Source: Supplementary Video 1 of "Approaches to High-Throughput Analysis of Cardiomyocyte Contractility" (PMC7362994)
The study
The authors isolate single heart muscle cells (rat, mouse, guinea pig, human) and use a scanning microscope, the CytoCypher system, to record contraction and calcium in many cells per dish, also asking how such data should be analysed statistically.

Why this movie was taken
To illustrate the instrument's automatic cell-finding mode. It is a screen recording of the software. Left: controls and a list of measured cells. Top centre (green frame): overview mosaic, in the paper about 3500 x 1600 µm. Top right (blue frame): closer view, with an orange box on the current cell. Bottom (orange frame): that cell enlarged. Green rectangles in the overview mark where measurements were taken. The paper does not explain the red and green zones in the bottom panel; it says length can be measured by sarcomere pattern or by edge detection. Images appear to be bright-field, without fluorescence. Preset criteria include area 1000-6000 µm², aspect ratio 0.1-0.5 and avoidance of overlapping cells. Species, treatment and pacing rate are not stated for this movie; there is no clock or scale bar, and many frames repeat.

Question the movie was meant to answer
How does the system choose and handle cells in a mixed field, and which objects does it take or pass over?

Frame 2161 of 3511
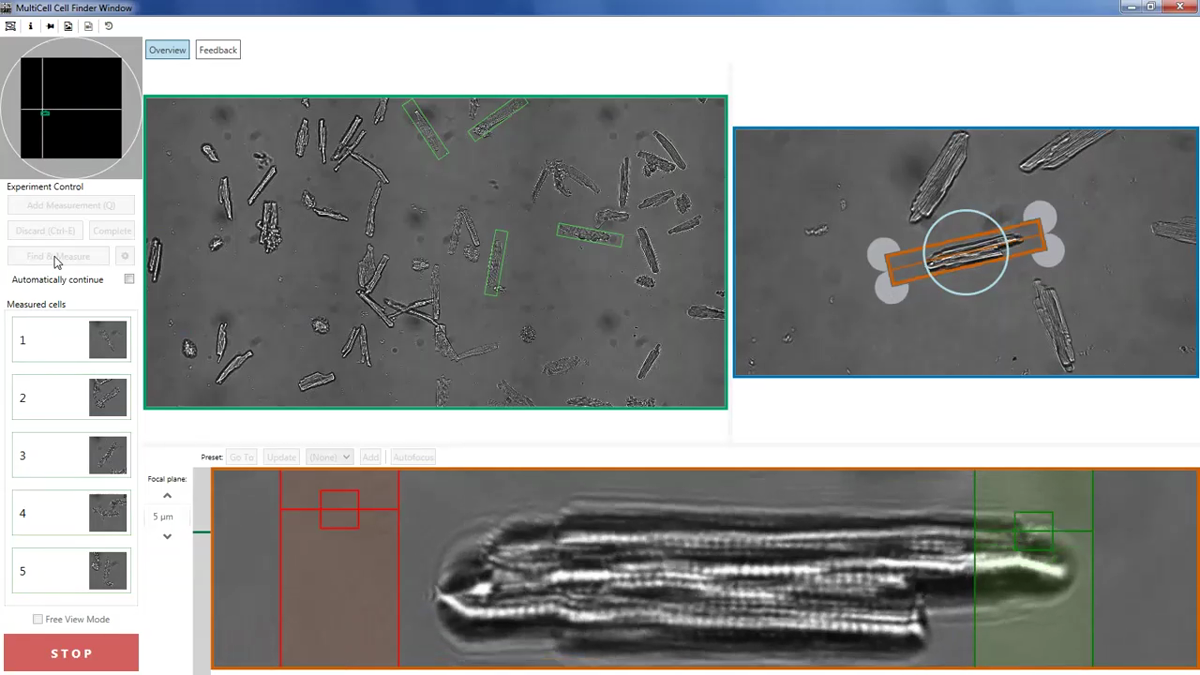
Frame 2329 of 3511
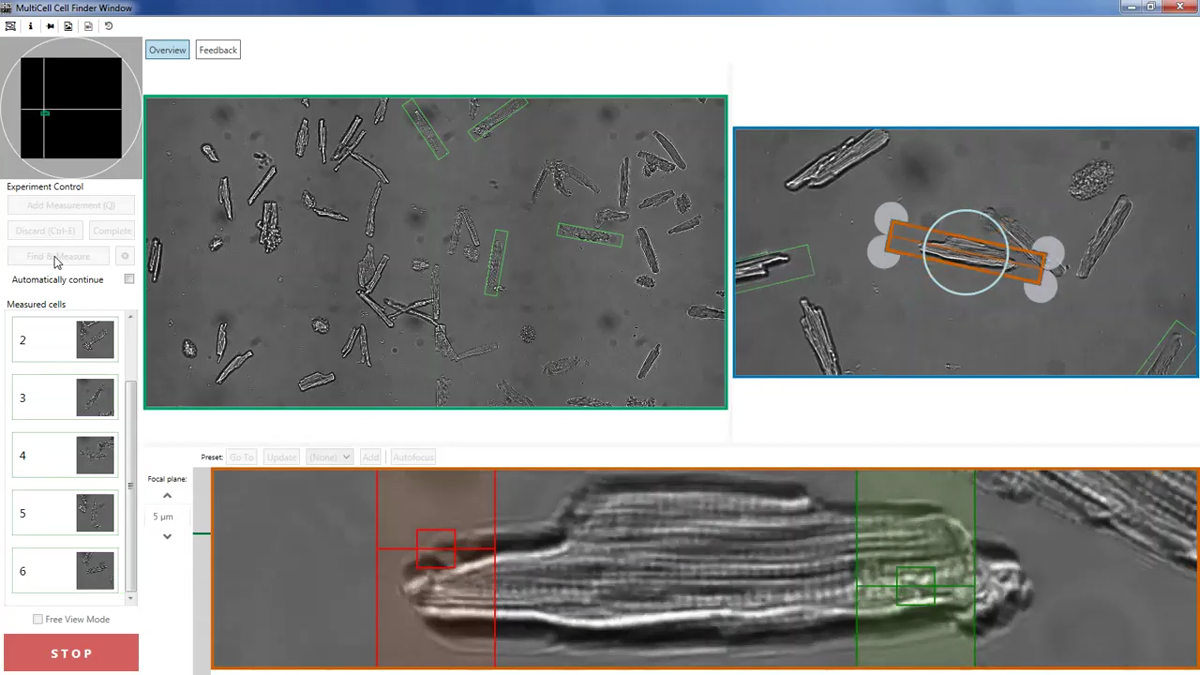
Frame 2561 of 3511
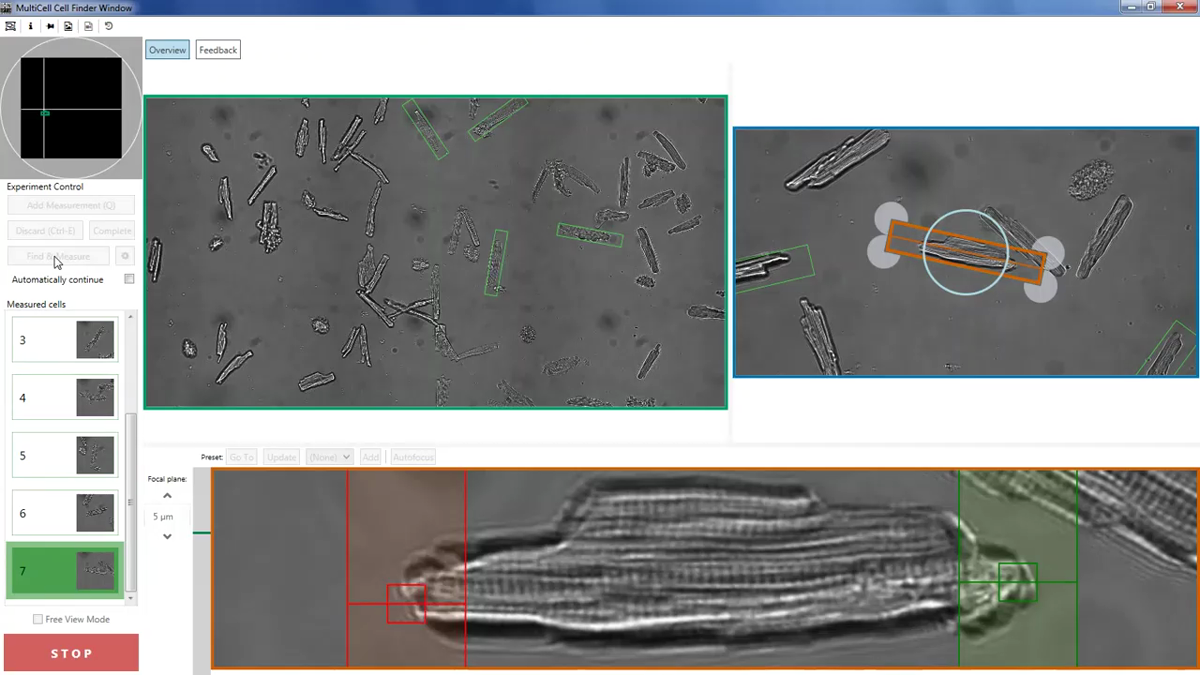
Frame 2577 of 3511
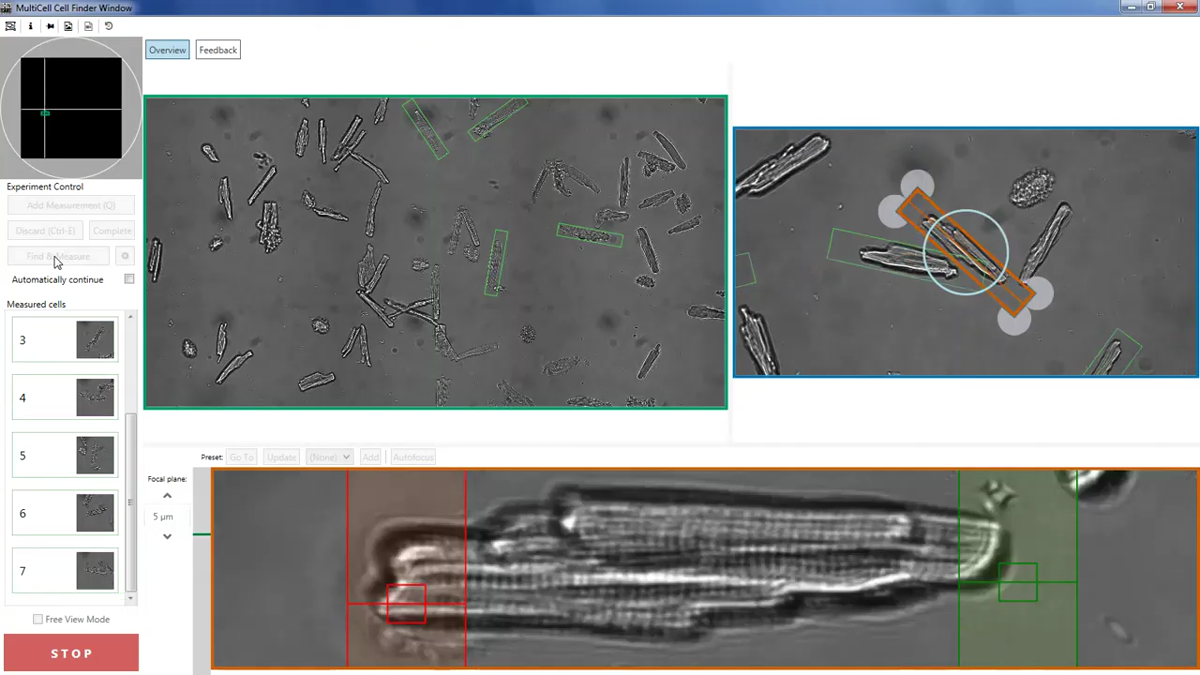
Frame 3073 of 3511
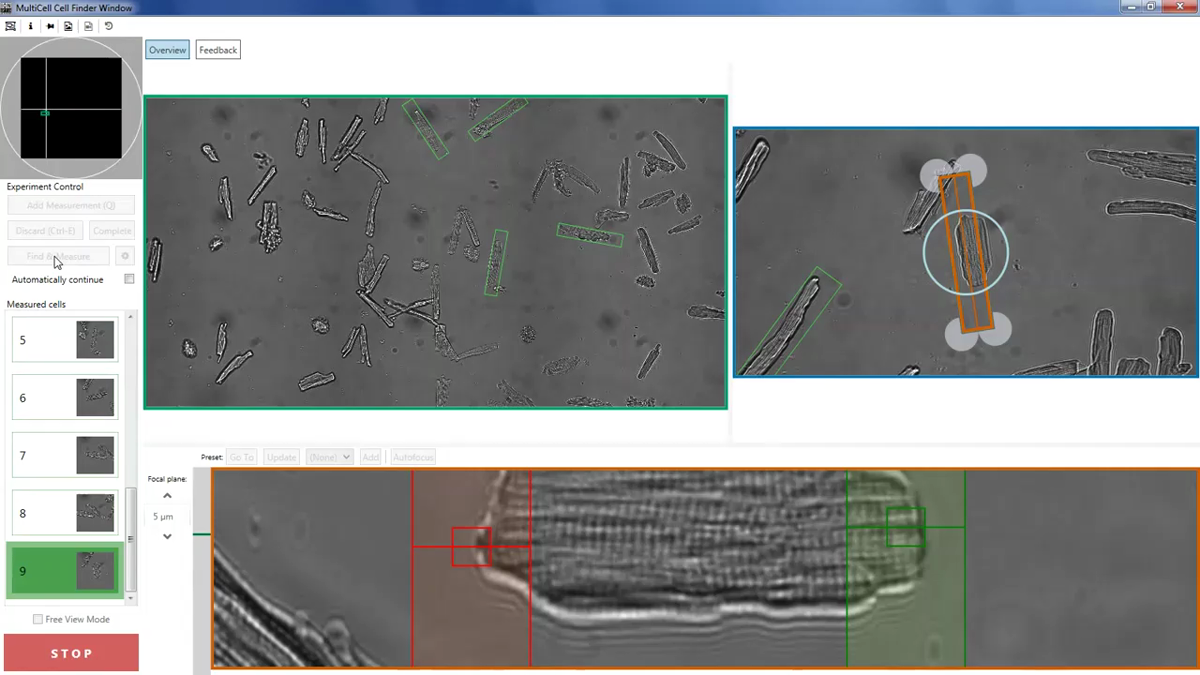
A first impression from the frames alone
A lone contraction appears to travel along one cell while its neighbours rest. Seen: the tapered end and middle draw in by about 2551, that end relaxes as the knob end is drawn in by about 2557, and the cell is at rest by 2563. Nearby rods stay still. Every shared beat logged elsewhere (169, 439, 679, 1039, 1339, 1849, 2059, 2689, 2959, 3199 and others) fits one 30-frame schedule, which predicts beats near 2539 and 2569, so this event falls between them. It also moves from end to end over about two sampling steps, whereas a shared beat was largely over by the next sampled frame (2059 to 2065). Known: a paced action potential activates a cardiomyocyte almost uniformly, while spontaneous calcium waves propagate and ignore the pacing phase. Inference: probably a calcium wave, perhaps started near the tapered end. Recoil or a sticking end could also delay the knob. If it occurred during the entry, it would contaminate the averaged transient.

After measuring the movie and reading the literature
Unpaced heart cell shows one travelling contraction
One of ten heart cells that the robot microscope accepted stayed still when its neighbour twitched to the pacing, then contracted alone, out of step, as a band of shortening that moved along the cell.

No dye was used and every sixth frame is available, so the cause and the starting point of this event are untested. Its movement is measured.

Paced heart cells normally shorten along their whole length almost at once. Here, 31 of 31 movements in seven parked cells fall on one 30-frame schedule, and in the five cells with both ends free to view, both ends come in within the same sample (24 of 24).

Cell 7 differs. At rest at 2545, it has by 2551 a shortened zone just left of mid-cell, and its tapered end has been carried in 5 px. At 2557 that zone has recovered and shortening lies toward the knob, whose tip is drawn in 4 px. At 2563 it is nearly at rest. Striation spacing, measured independently, agrees: x=610-720 is 5.0 % shorter at 2551 and 1.0 % at 2557, while x=810-920 goes from +0.4 % to -2.8 %. A knob that was merely late would not do this. Screen tearing would leave a seam, and there is none.

The neighbour in the same panel, later cell 8, twitches at 2419 and 2509 while cell 7 is still, and is still when cell 7 contracts. It also twitches alone at 2569, but cell 7 might then be refractory. In the next view cell 7 shows no twitch at four of cell 8's beats and contracts off schedule at 2791. That view is less sensitive, and this second contraction shows both ends inward in one sample, so travel is shown once, not twice. A rod that is probably cell 7 moves at 2299, but on a scheduled phase and with failed image matching.

A spontaneous calcium wave is the best explanation, about 85 %. The band covers about 44 um in six frames, if striations are 1.8 um apart. That is 220 um/s for 1 Hz pacing, faster than the usual 100-118 um/s, or 110 um/s for 0.5 Hz. The movie gives no clock.

The biology is ordinary. Waves in stimulus-unresponsive rat myocytes, confined to single cells, are published, as are waves in isolated myocytes. The paper already says 20-30 % of unloaded rat cells appear non-contractile and keeps zero-shortening cells in averages. Cell 6 fits that class, and cell 4 skips beats with one unexplained off-schedule movement. What the passages and figures read do not describe is a silent cell that makes its own travelling contraction; its manual rule would exclude such a cell, its automatic rule is by shape. This is one cell of ten in one movie. Whether the event entered the saved trace, or was filtered later, cannot be told.

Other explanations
1. Unevenly activated spontaneous or escaped action potential: about 8 %. Fits wrong phase and 2791; does not fit a band that leaves one zone relaxed as the next shortens.
2. Paced twitch with sticking or delayed knob: about 4 %. The first reader's refutation test (all segments shorten together, only the knob late) came out against this: mid-cell spacing had recovered when x=810-920 shortened. Phase is also wrong.
3. Recording artefact (stale tiles, codec): about 2 %. Displacement at 2551 is smooth, changes sign with no seam, and the right side has also moved; key frames are 2497 and 2563. The codec or display does hide some beats (2449, 2479, 2539).
4. Pull by a neighbour or stage motion: under 1 %. Cell 8 and the other tested rods are still.

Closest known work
Nearest: PMC9842683 (opened): calcium waves with asynchronous contractions at 117.8 um/s in rat myocytes unresponsive to electrical stimulation, not spreading to neighbours. Same pattern; differs in being saponin-injured whole heart, calcium dye, 131 per minute.
PMC5852542 (opened): spontaneous calcium waves in isolated rat ventricular myocytes under modest overload, 18.7 per minute; dye.
PMC8706945 (opened): model; quotes wave speeds around 100 um/s, dependent on overload and temperature.
PMC7396550 (opened): same instrument; excludes cells with no more than four fitted transients; returned passages do not mention waves.
PMC5742250 (abstract only): scores aftercontraction and contraction escape in human myocytes.
Left as new: only that such a cell can be seen in this movie among automatically accepted cells.

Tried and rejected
Cell 6: no motion at all, though another rod twitched at 2209; silent but no wave. Cell 4: large scheduled beat at 1339, silent at 1399 and 1429 when other rods twitched, and an off-schedule, left-weighted motion at 1417 (2.4 px, one sample, slow return); possible second case, not counted because travel is unresolved. Live frames 2335-2407 and 3343-3433 too noisy or refocusing to test; parked frames after 3439 show no clear cell 7 motion but cell 7's position there was not checked. Image match of cell 7 to the rod in view at 2281 failed (0.46, wrong place); identity rests on position and shape. Closer-view motion maxima of 20 px or more are overlay artefacts.

